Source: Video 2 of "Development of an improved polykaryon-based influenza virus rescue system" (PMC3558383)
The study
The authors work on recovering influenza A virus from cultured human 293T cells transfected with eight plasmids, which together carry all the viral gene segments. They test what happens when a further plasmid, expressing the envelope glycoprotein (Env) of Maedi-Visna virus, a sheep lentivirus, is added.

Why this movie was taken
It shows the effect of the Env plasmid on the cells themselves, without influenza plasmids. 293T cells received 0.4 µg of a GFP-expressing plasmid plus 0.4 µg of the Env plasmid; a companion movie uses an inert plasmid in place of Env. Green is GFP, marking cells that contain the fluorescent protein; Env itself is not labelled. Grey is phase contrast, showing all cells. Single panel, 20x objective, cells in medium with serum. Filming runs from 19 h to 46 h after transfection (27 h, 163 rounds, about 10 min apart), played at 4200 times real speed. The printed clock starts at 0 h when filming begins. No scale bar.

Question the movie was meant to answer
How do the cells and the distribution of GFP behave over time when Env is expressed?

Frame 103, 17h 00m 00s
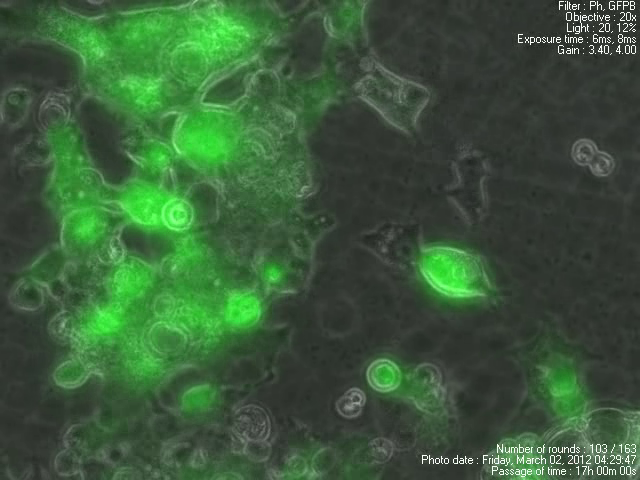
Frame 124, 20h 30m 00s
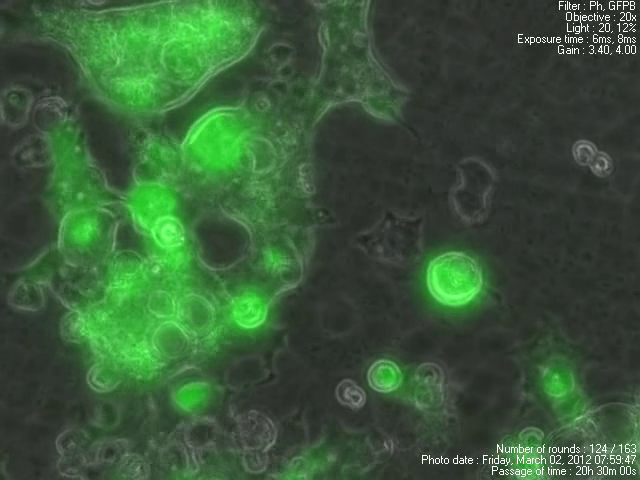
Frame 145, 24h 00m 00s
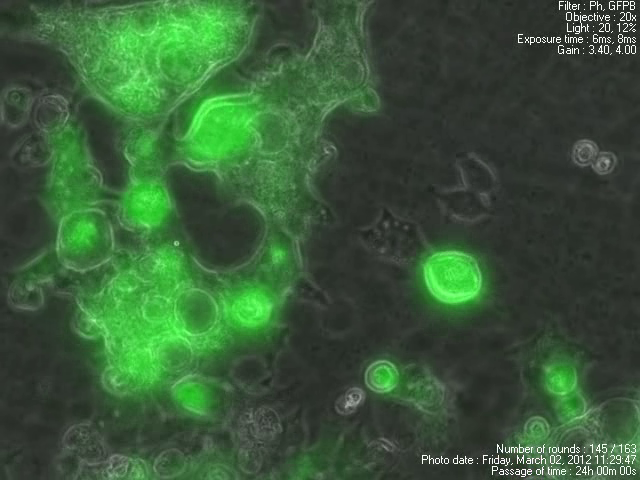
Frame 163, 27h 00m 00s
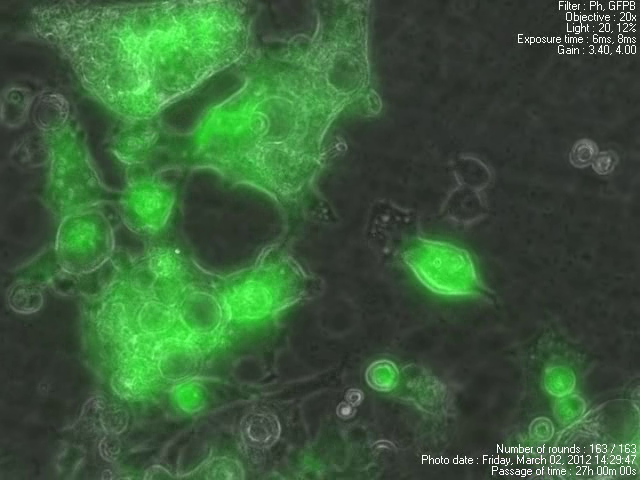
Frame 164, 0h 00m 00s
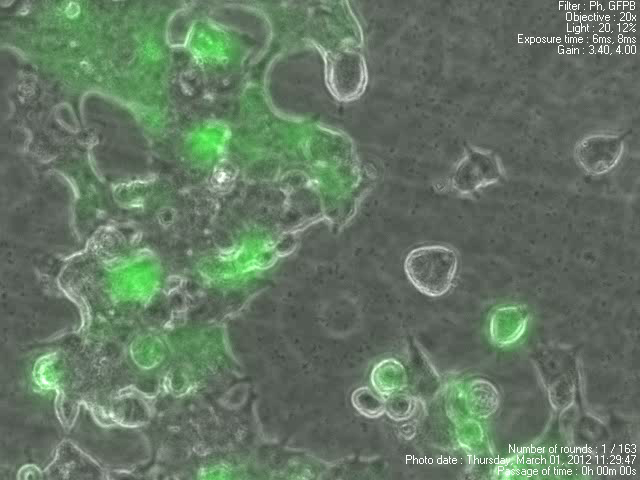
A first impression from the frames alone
The newly fused cell rounds into a smooth ball for several hours, then re-spreads without dividing: a possible abortive mitosis. Seen: about 4 to 5 hours after GFP crossed, the spindle-shaped pair becomes a smooth phase-bright sphere (clear by 19h20), stays round to about 23h10, becomes angular by 24h and is a spindle by 24h50, with no daughters. Established: mitotic cells round up, and syncytia made by HIV-1 Env can enter an abnormal mitotic state. Inference: two nuclei pooled in one cytoplasm may have entered mitosis, stalled and slipped out. The notes read only the re-spreading, as re-adhesion. Simple loss and recovery of adhesion remains a strong alternative, because unfused cells here also round up.

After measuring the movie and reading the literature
Fused cell balls up, then flattens without dividing
One cell made by a sheep-virus fusion protein slowly pulled itself into a ball for about four hours and then flattened again without dividing; the movie cannot show why, but long rounding is also seen in cells that had not fused, so a failed cell division is not the likeliest reading.

The deciding test, chromatin or cyclin B during the round phase, cannot be run here: there is no DNA label, GFP is saturated and a phase halo hides the interior. What follows is one cell (1 of 1).

Seen. In the Env culture a compact GFP cell touches an unlabelled neighbour, and between frames 83 and 84 GFP floods part of it. A left-hand part never fills, so the neighbour was probably two apposed cells. The merged cell begins as a spindle (aspect 2.08), shortens over about five hours, is a smooth phase-bright sphere from about frame 118 to 142, roughly four hours, and within 40 minutes becomes angular, ending as a spindle along its old axis. Phase outlines give aspect 1.01-1.10 in the round stage. No furrow or daughters appear in any frame from 115 to 146. The observation is real.

Comparison. In the inert-plasmid movie, 3 of 3 chosen unfused objects stayed rounded for hours without dividing: an unlabelled cell for 16 hours, a green sphere and a doublet. Only the doublet re-spread, and it was ovoid. The unlabelled cell shrank and may be dying. So long rounding without fusion is shown, but the full cycle was matched in 0 of 3. In the Env movie the donor had been compact for eight hours before fusing, and one large syncytium was ball-like for hours and spread again, though it is cut by the image edge and merged with neighbours as it spread. The proposal's refuting test is partly met.

Two control cells divided. One compacted for about three hours, was a true sphere for about 40 minutes and cleaved; the other went from polygon to cleavage in one ten-minute step. Slow compaction can therefore precede mitosis, and a four-hour sphere is what arrest would give. A GFP-poor round body also fades as the cell rounds; what it is remains unknown.

Inferred. Reversible loss of spreading by an interphase cell that keeps a tether is the best reading (about 0.65); abortive mitosis is about 0.2. Whether fusion drives the rounding is untested. The nearest paper opened, PMC8302681, reports fewer mitotic-marker-positive nuclei after VSV-G fusion and 88-95% of fused cells, 293T included, staying intact. That leans against mitosis, with another fusogen.

The source text mentions only fusion, GFP transfer and continued division; Figures 1 and 2 do not show this event. It is an unreported single event with a probably ordinary cause.

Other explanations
A. Abortive mitosis / slippage, about 0.2. For: smooth sphere, tail, no daughters, return to a spindle; 1 of 2 dividing control cells compacted for about 3 h before a final sphere (frames 77-80, divided by 82; one outline there, frame 76, reads 1.41). So slow onset does not exclude mitosis. Against: dividing controls held a true sphere for about 40 min (1 of 2) or went from polygon to cleaving in one frame (1 of 2), against about 4 h here. Since arrest predicts a long sphere, this does not refute it. No chromatin evidence either way.
B. Fusion-driven remodelling as cause of the rounding: a sub-version of the best reading, about 0.25 and overlapping with it. For: onset follows fusion; two other apparent syncytia round up. Against: unfused control objects round too; the process takes hours, whereas reported membrane loss is within 30 min.
C. Stressed or dying cell that recovers, about 0.08. Another GFP-positive, apparently fused mass rounds at frames 30-34 and disintegrates at 41, but this cell re-spreads and keeps its GFP.
D. Focus or display artefact, about 0.02: neighbours keep their shape and sharpness.
E. Vacuole, second fusion or engulfed body as cause, about 0.05: a smooth GFP-poor sphere inside the recipient (frames 40-108) is no longer distinct by about 120, just as the cell becomes round; its identity is unresolved. If it were a nucleus, its loss of outline would favour A; against that, GFP looks weaker there for hours, though GFP normally enters nuclei.

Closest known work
PMC8302681 (opened at passages), nearest: VSV-G-fused cells. Plasma-membrane area drops 15% within 30 min (SUM-159); P21 transcript rises and the mitotic marker pH3 is threefold lower in fused cells; 88-95% of fused SUM-159, U2OS and 293T cells remain intact; the authors infer arrest of mitotic entry. Same: fusogen-made syncytia, including 293T, that mostly do not divide. Differs: another fusogen; no hours-long ball and re-spreading in the passages read. It leans against mitosis, but 5-12% of fused cells did split, and the authors say cells in conflicting mitotic phases die and drop out of their analysis. Left as new: one timed round-and-re-spread cycle after a lentiviral Env fusion.
PMC5823155 (opened; abstract only available): HIV-Env fusion by flow cytometry; no shape or mitosis.
Not opened, search listing only: PMC6721694 (polyploid cells arising by slippage, cytokinesis failure or fusion after heat stress, with multipolar division); PMC9957731 (endomitosis in giant cancer cells); PMC3006339 and PMC7098889 (mitotic slippage).
The HIV-1 Env 'abnormal mitotic state' cited by the first reader was not found by two searches and remains untested.

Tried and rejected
First radial outline leaked into debris and the cell interior. The second radial and connected-component outlines are valid for the round phase only; spindle-phase values, including spurious aspects of about 3-4, were discarded. GFP area growth is inflated by glow and saturation and is not used as size. Nuclei could not be counted: a round body at frames 84-108 and a small ring at 151-163 are visible but cannot be called nuclei. Control mitosis trackers merge with neighbours before frame 66 and after 84. A GFP ball at upper centre (frames 92-150) that spreads late was not counted, because its borders and fusion status are unclear. My first draft said the control largely meets the refuting test; on recount that was too strong (long rounding 3 of 3 chosen objects, recovery 1 of 3), so it is narrowed to 'partly met' and the verdict changed from 'not supported' to 'cannot tell'.

